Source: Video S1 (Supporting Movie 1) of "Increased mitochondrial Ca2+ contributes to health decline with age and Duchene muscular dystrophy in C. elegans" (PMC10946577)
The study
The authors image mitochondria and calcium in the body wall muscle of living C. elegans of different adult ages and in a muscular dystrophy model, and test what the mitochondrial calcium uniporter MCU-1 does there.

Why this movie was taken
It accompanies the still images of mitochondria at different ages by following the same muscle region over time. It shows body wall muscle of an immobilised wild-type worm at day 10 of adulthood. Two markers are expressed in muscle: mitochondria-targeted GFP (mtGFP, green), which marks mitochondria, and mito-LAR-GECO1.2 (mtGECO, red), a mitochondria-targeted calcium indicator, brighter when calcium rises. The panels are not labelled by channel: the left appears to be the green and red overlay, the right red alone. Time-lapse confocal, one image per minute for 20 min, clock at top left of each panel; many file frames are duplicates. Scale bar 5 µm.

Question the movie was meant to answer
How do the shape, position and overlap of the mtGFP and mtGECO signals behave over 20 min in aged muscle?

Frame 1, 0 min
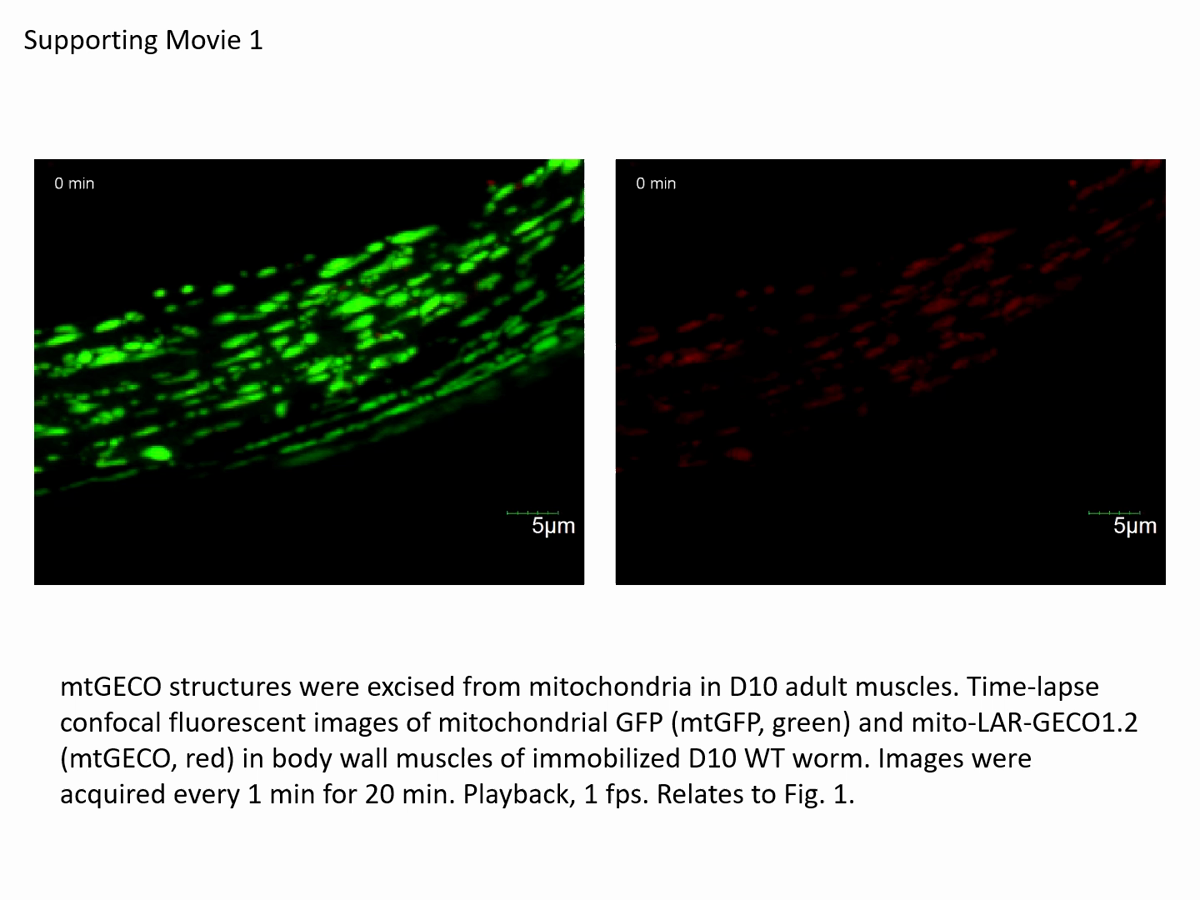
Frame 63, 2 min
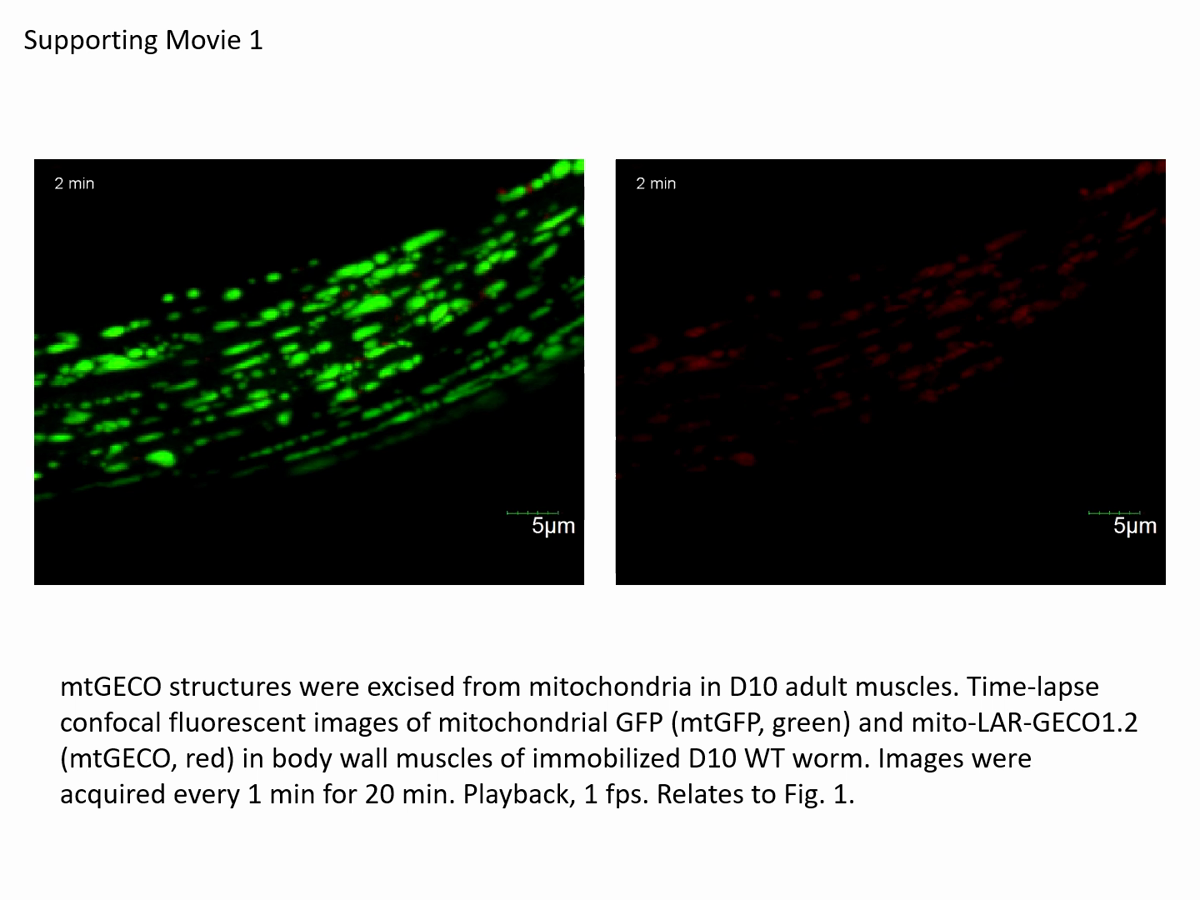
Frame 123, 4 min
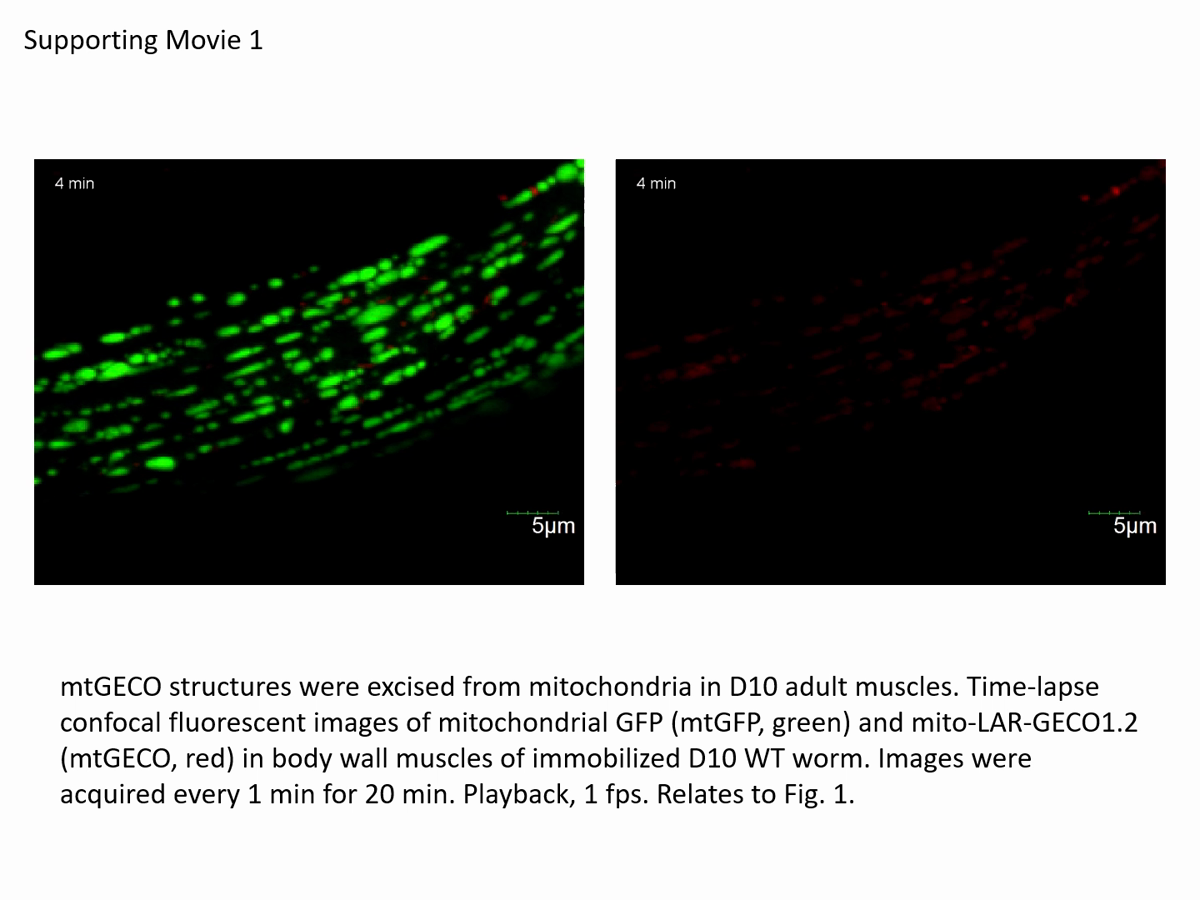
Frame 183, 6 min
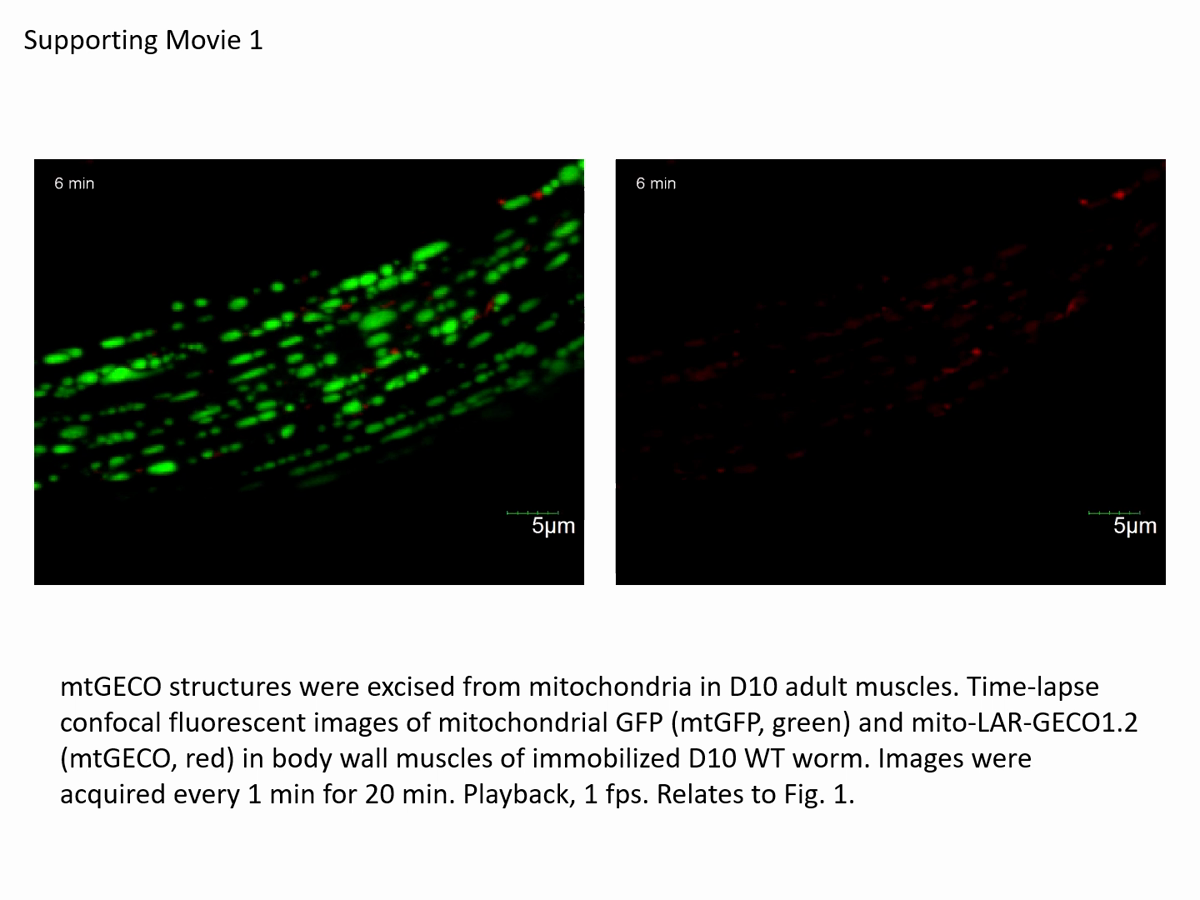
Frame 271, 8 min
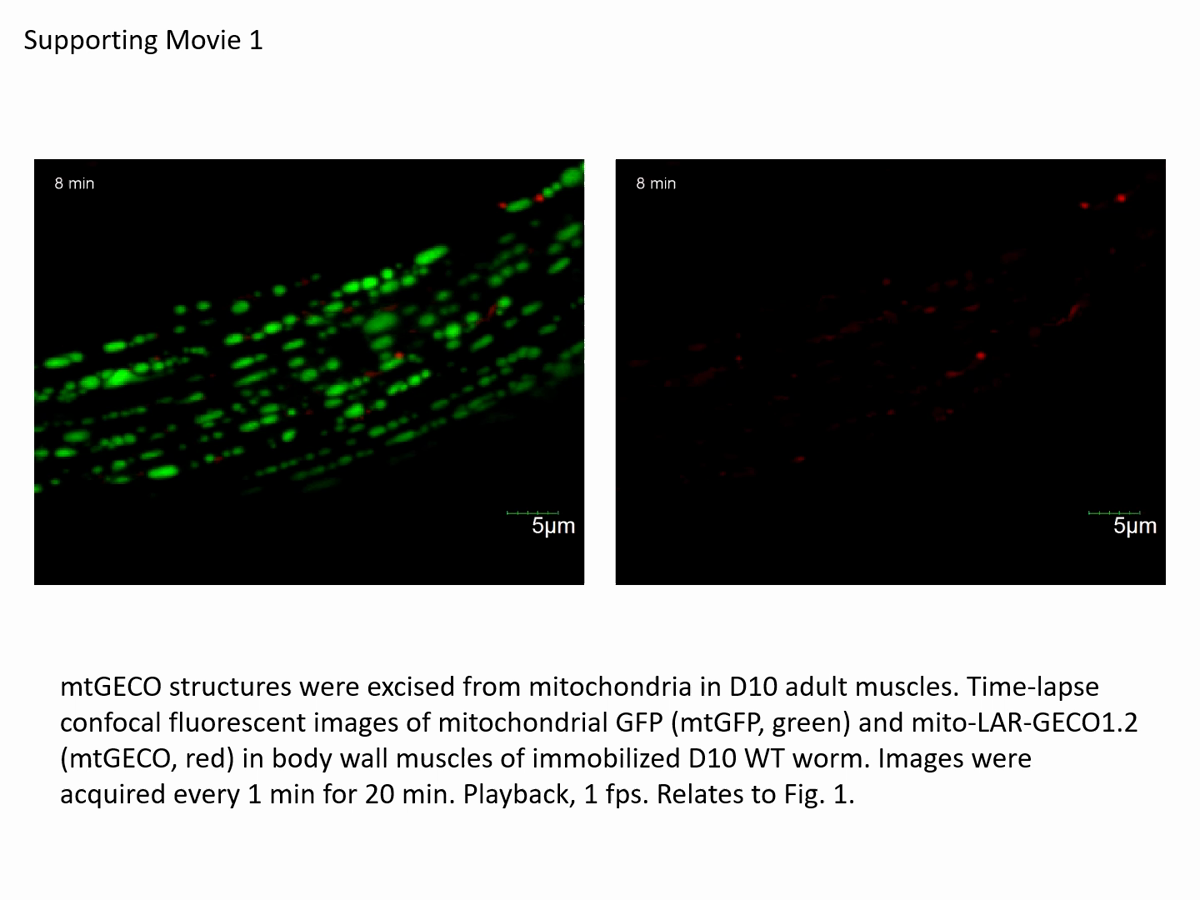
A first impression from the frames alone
MtGECO fades out of the mitochondria far more than the puncta gain, so separation of the markers is mostly loss rather than transfer. Seen: mtGECO largely follows mtGFP at 0 min, and by about 11 min only small mtGFP-poor compartments stand out. By the measurements in the notes, the puncta gain less than a tenth of what the mitochondria lose, and some puncta are already separate at 0 min. Inference: the caption's excision need not be the main process. Pre-existing compartments may be unmasked and brighten while the matrix sensor bleaches, loses calcium or meets a lower pH. Selective retention in the puncta is unexplained, because bleaching alone should dim both populations.

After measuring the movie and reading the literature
Mitochondrial calcium sensor fades while red dots persist
In one ageing worm muscle filmed for 20 minutes, the red calcium sensor faded almost completely from all the mitochondria measured while small green-poor red dots kept their light as a group, some brightening and some fading, and the movie cannot tell whether the dots were filled from the mitochondria.

The movie follows one field of day-10 worm muscle in which mitochondria carry a green marker and a red calcium sensor. Two checks went against my first reading. Red does not fade at the same rate as green, and red-only puncta do not brighten as a group.

What is seen. After drift correction, displayed red inside mitochondria falls from 484k to 9k units by 11 min and to under 2k by 17 min. By 7 min red has fallen more than green in 45 of 45 mitochondria, although early clipping of green exaggerates this. The 27 puncta that are bright late gain only 4-7% of what mitochondria lose, whatever display floor is assumed. Because they were picked late, that gain is an upper-side estimate. Puncta picked at 6 min and followed forward keep their summed light (33k to 35k): 13 of 26 end brighter and 10 fall below half. So the observation that mitochondria lose far more than puncta gain is right.

What is inferred. The likeliest cause of the fade is bleaching of the matrix sensor, made to look complete by a dark cut-off in the display. Green also fades, and a fit with a cut-off is better than one without. But the bootstrapped red rate, 0.123 per minute, is about twice that of unclipped green, 0.061, with overlapping intervals, red starts slowly, and the cut-off itself was not proven. Falling matrix calcium or pH remains possible; the sensor is pH sensitive. No control in the paper's movies separates these.

'Mostly loss rather than transfer' does not follow from the balance. Depending on how fast puncta bleach, the corrected gain by 17 min is 0.15 to 1.1 times the starting mitochondrial signal. Evidence leans weakly against simple transfer: nearby mitochondria are not depleted, puncta sit between mitochondria at chance, and from 12 to 17 min total field red rises by 13k while visible mitochondria lose 4k. A pool hidden by the display, a focus change or slight background rise could weaken that. Selected examples do look like red bridges rounding up.

The paper reports red-only structures, autophagy and lysosome overlap and acid effects, and reads the movie as isolation from the network. Nothing read there mentions the fade. The other movies cannot test it. What remains new is a modest caution: this recording alone neither proves nor refutes excision. Lower light dose, a calcium-insensitive matrix marker and photoconversion would decide.

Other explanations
A. Real transfer or pinching off (authors' reading), about 20% as main source of puncta. For: selected crops show red bridges or tails beside green mitochondria rounding up; a bleach-corrected balance allows it. Against: mitochondria 9-15 px from puncta keep more red (0.50 against 0.28-0.39 at 5 min; halo contributes); bridging position at chance (12 of 27, null 11.8, 95% 8-15); from 12 to 17 min late-picked puncta gain 16.6k and total field red 13k, while visible mitochondria lose only 4.1k. A pool hidden under the display floor could still supply it.

B. Matrix calcium loss or acidification as main cause of the fade, about 25% (raised, because red fades faster than green and with a lag). LAR-GECO1.2 is pH sensitive (calcium-bound pKa 5.8/8.9). No direct test.

C. Focus change, about 20% for part of the puncta turnover: one punctum vanishes between 17 and 18 min, and 7 of 26 picked at 6 min are gone later. Cannot explain retained green with lost red in the same mitochondria.

D. Rising pH or calcium inside the puncta: possible, untested; weakened because early-picked puncta do not brighten as a group.

E. Blue-light photoactivation (R-GECO1, about 2-fold, decays in about 1 s): too brief, not compartment specific.

F. Autofluorescence or red-converted GFP: off-tissue red rises but is tiny; no mtGECO-free time-lapse exists. Fig. S2B shows red nuclei in ccIs4251 without mtGECO.

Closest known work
Nearest: PMC10946577 (opened; source): same movie and red-only structures; left as new is only the measured fade, the turnover of puncta and the point that the balance is undecidable without bleaching rates. PMC3586699 (passages opened): R-GECO1/mApple bleaching and photoswitching; a relative, not this sensor in worm mitochondria. PMC4214425 (passages opened): LAR-GECO1.2 pKa values. PMC7616637 (passages opened): lysosomal uptake of inner-membrane vesicles that keep mCherry after GFP is lost, but lack matrix. PMC11853634 (passages opened): mitochondrial shape change from imaging light in fibroblasts. PMC13510160 (passages opened; same strains): static mtGECO values; no time-lapse budget in what was read. PMC6961211 (abstract only): red-only dots as mitophagy readout.

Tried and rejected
Equal decay of both colours: withdrawn after bootstrap. General brightening of puncta: withdrawn; early-picked sets rise and fall about equally. Constant floor by regression over 17 mitochondria: inconclusive. Local depletion near puncta: not found, opposite sign. Puncta favouring gaps between mitochondria: at chance. Red saturation: at most 4 px. Repeat in other movies: not testable.

